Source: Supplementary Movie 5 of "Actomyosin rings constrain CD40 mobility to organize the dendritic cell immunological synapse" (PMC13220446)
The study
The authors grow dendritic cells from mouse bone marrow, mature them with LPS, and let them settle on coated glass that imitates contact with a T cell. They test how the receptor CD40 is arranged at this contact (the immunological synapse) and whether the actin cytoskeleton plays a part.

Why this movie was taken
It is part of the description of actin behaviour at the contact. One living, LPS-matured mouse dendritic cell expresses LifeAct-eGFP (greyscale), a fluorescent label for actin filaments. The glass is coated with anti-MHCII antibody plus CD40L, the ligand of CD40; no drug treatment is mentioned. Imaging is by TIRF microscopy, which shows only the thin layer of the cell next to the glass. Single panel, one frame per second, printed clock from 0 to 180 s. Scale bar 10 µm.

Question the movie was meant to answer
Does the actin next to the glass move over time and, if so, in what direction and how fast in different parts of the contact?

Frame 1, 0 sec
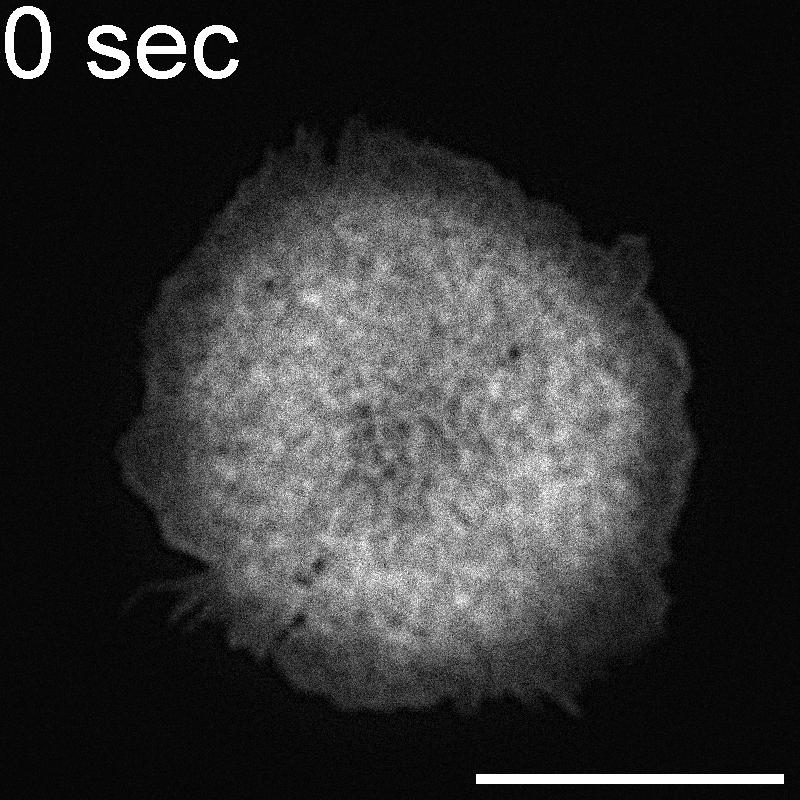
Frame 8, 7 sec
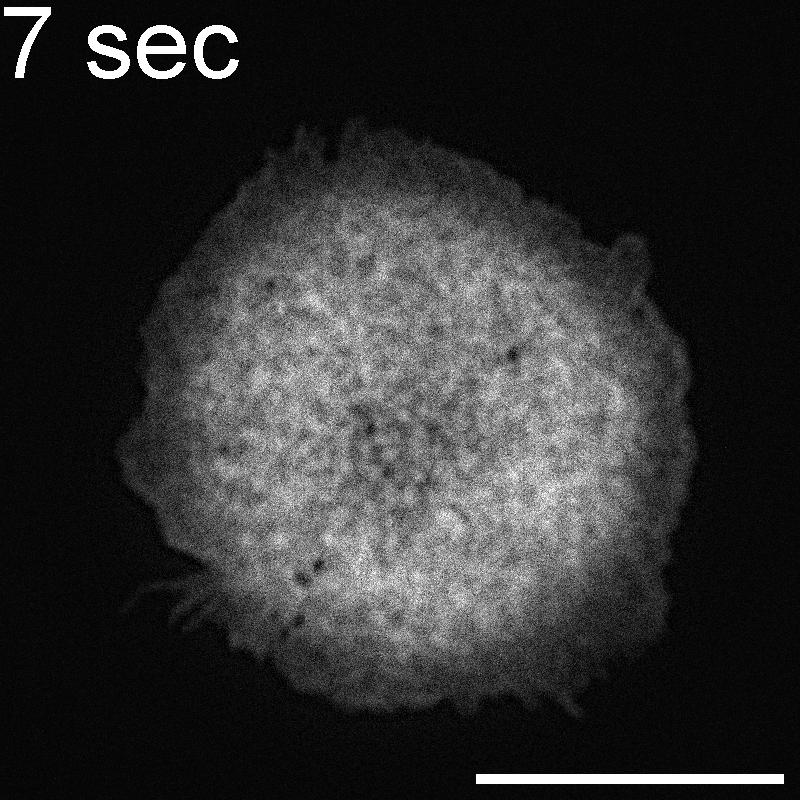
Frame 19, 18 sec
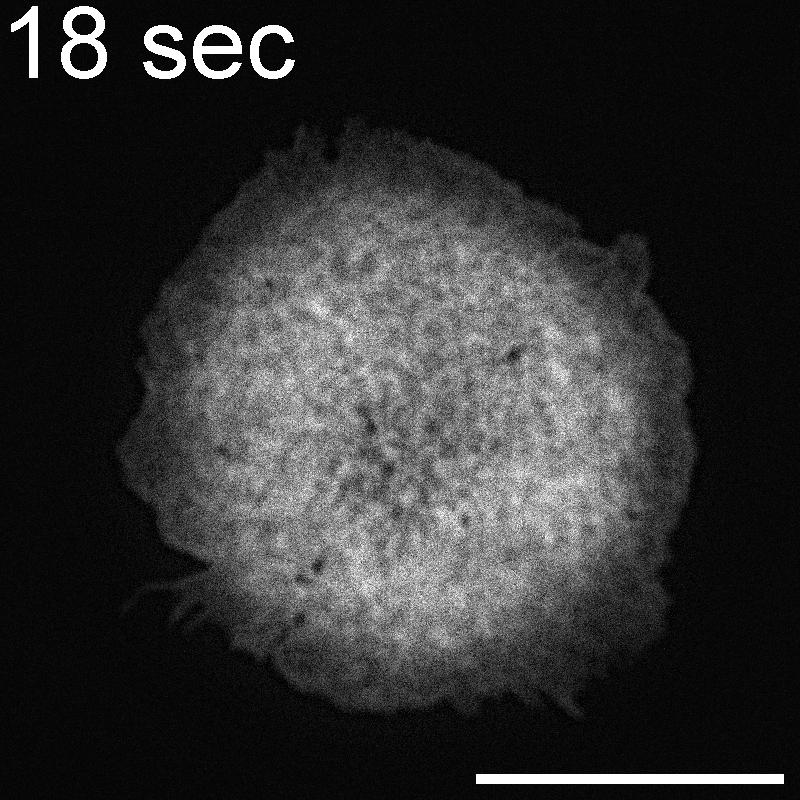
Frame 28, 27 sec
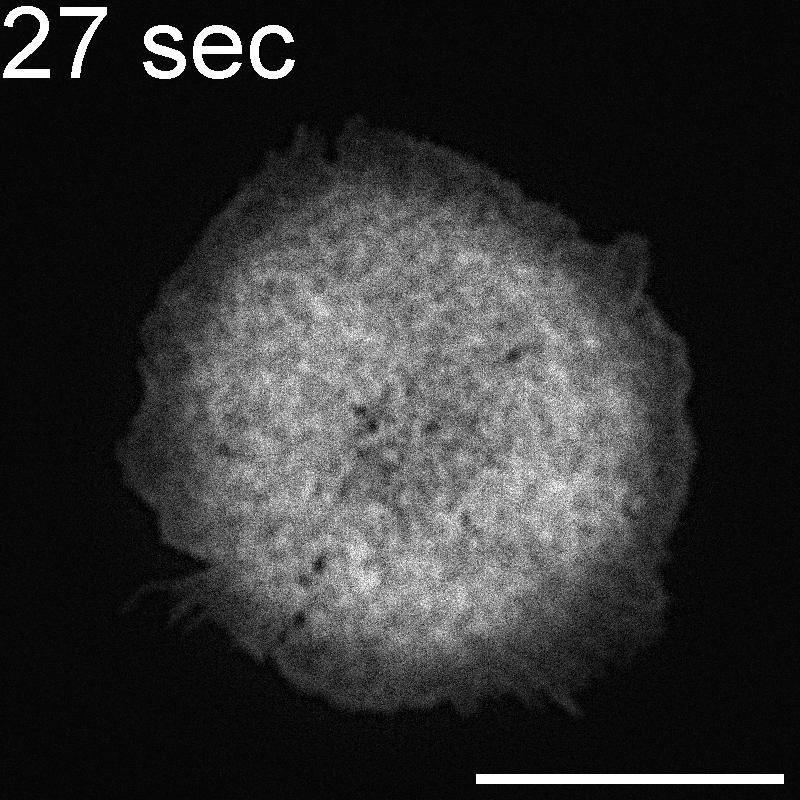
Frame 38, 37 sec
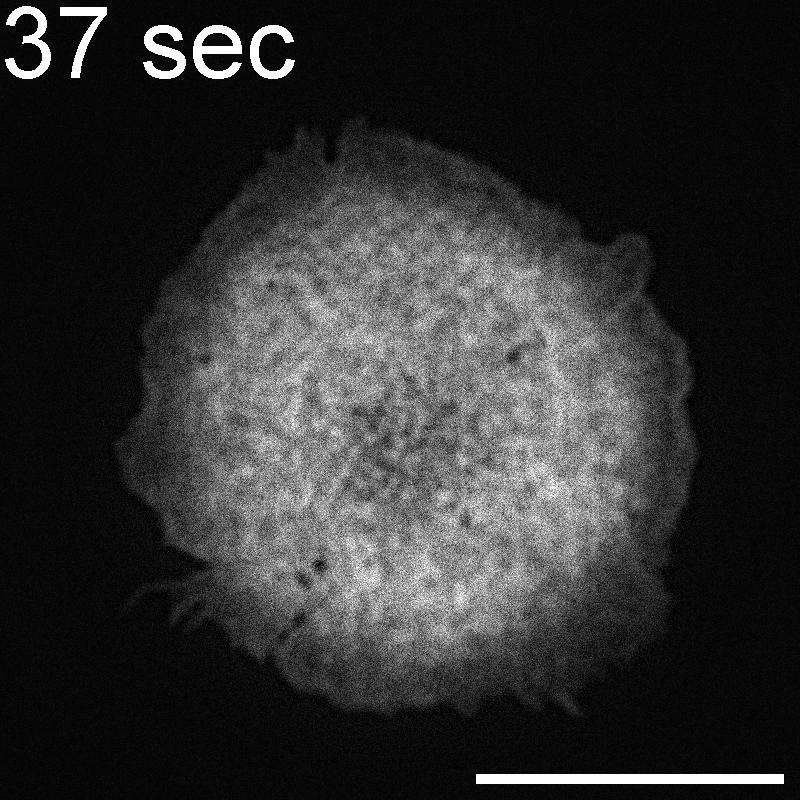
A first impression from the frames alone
Submicrometre actin-poor holes stay anchored for minutes inside a moving, fast-remodelling network. Seen: the most distinct holes keep their sites for three minutes while the measured ring texture around them moves inward at about 0.5 to 0.6 µm/min, which would carry a passive gap about 1.5 µm. They fade and return at the same place. Established: a gap that is part of the flowing network should travel with it. Inference: something outside the flowing layer fixes them, such as an adhesion, lifted membrane, a docked organelle, or a patch of receptor bound to immobile ligand. The background does not explain them, and they could matter for CD40 or MHCII transport if they are receptor-rich or act as obstacles.

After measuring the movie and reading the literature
Fixed dark gaps in flowing dendritic-cell actin
In the one dendritic cell filmed, four clear actin-poor spots stay in place for three minutes while the actin beside them slides towards the cell centre, but an actin label alone cannot show what keeps them there.

What cannot be tested comes first. There is one LifeAct cell, no second label and no view of the bare glass, so neither repetition nor cause can be settled.

The position claim holds. The four clearest dark spots, 4 of 4 in this 1 cell, drift by less than 0.005 µm/min along the radius; all ten tracked ring or edge sites stay below 0.05. Unconfined kymographs agree for most, and a separate tracker holds three of them for the full 180 s.

Actin beside them moves. With holes masked and the static image removed, flow is inward at about 0.5-0.7 µm/min at 9 of 10 sites; the tenth, G, is weak. A passive gap would have moved 1.4-2.1 µm. The reader's 0.5-0.6 is right on the movie's own scale.

Three results narrow the claim. First, "fade and return" is shown completely by only one site, E; F is nearly absent early, and the four strongest vary but never close. Second, the holes are not a sharply separate class: a third of the texture correlation is static, three bright patches persist as well, four of ten unnamed long-lived gaps are also nearly still, and short-lived gaps move at 0.31, slower than the flow estimate. Third, "submicrometre" is insecure. The movie bar says 10 µm but Fig. 4C shows the same cell with a 20 µm bar. Lens and camera, cell area and published speed favour 20; image sharpness favours 10. Holes are 0.23-0.52 µm across on one scale, up to about 1 µm on the other. That they lag the flow is independent of scale.

That something outside the flowing layer fixes them is a fair inference. What it is remains untested. Membrane lift, fold or a small obstacle is my first choice because several sites lie roughly along a line from the flank cleft (by eye). Downstream tails are clear in only 3 of 8 sites and lagged correlations disagree. Changing depth argues against dirt or camera pattern for E and F, less so for A and D. No link to CD40 or MHCII was tested; the other movies show CD40 in different cells.

The passages and figures examined do not report the holes. The nearest paper is PMC10200693, with immobile actin-free membrane sites in dendritic cells on glass; NK clearances and slowed flow over trapped receptors are related. What is left is their persistence beside flow in one dendritic cell: a new case of a known kind. LifeAct with a membrane dye and interference reflection would decide.

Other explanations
1) Docked organelle or exocytic/endocytic site, about 15%: size fits; no label.
2) Actin-independent adhesion or ESCRT/integrin membrane site, about 10%: known in dendritic cells on glass, immobile and F-actin-free. Against: those are micrometre worms or rings blocked by serum or a protein coat, whereas this glass is coated and the culture medium contains serum.
3) Immobile CD40 or MHCII patch, about 5%: confined TCR clusters slow actin, with no hole reported in the passages read.
4) Purely optical shadow, dirt or camera fixed pattern, about 10%: predicts constant fractional loss. Rejected for E and F, which fill in; unlikely for B and C (0.40-0.76 and 0.35-0.70); least excluded for A (0.40-0.55) and D (0.34-0.58). The general static texture keeps it alive.
5) No real flow near the holes: unlikely at A-F by masked correlation with synthetic checks; open at G.

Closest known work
NEAREST, PMC10200693 (opened by keyword): immobile F-actin-free ESCRT/integrin sites on the glass-facing membrane of dendritic cells, for about 3 h. Same: cell class, immobile, actin-free. Differs: IST1-defined worms/rings, blocked by serum or coating. Left as new here: gaps holding position beside measured centripetal flow, in one cell on anti-MHCII + CD40L, and one weaker gap closing and reopening in place.
PMC12798694 (opened): such ESCRT structures absent at the T cell contact.
PMC5835143 (opened): NK actin clearances form, persist and close independently of granules; no persistent retrograde flow there.
PMC2912367 (opened): T cell actin slows over trapped TCR clusters and recovers.
PMC8366227 (opened by keyword): dendritic-cell synapse review; search words found no such holes.
PMC3172191, PMC3172219 (abstracts only): low-density actin at NK granule sites.

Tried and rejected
Raw correlation underestimated flow and 61-s-mean removal overestimated it; whole-movie-mean removal with synthetic checks was used. Lagged depth correlations were inconsistent, so no wake is claimed. CD40 movies gave nothing interpretable. Two scale tests disagree.

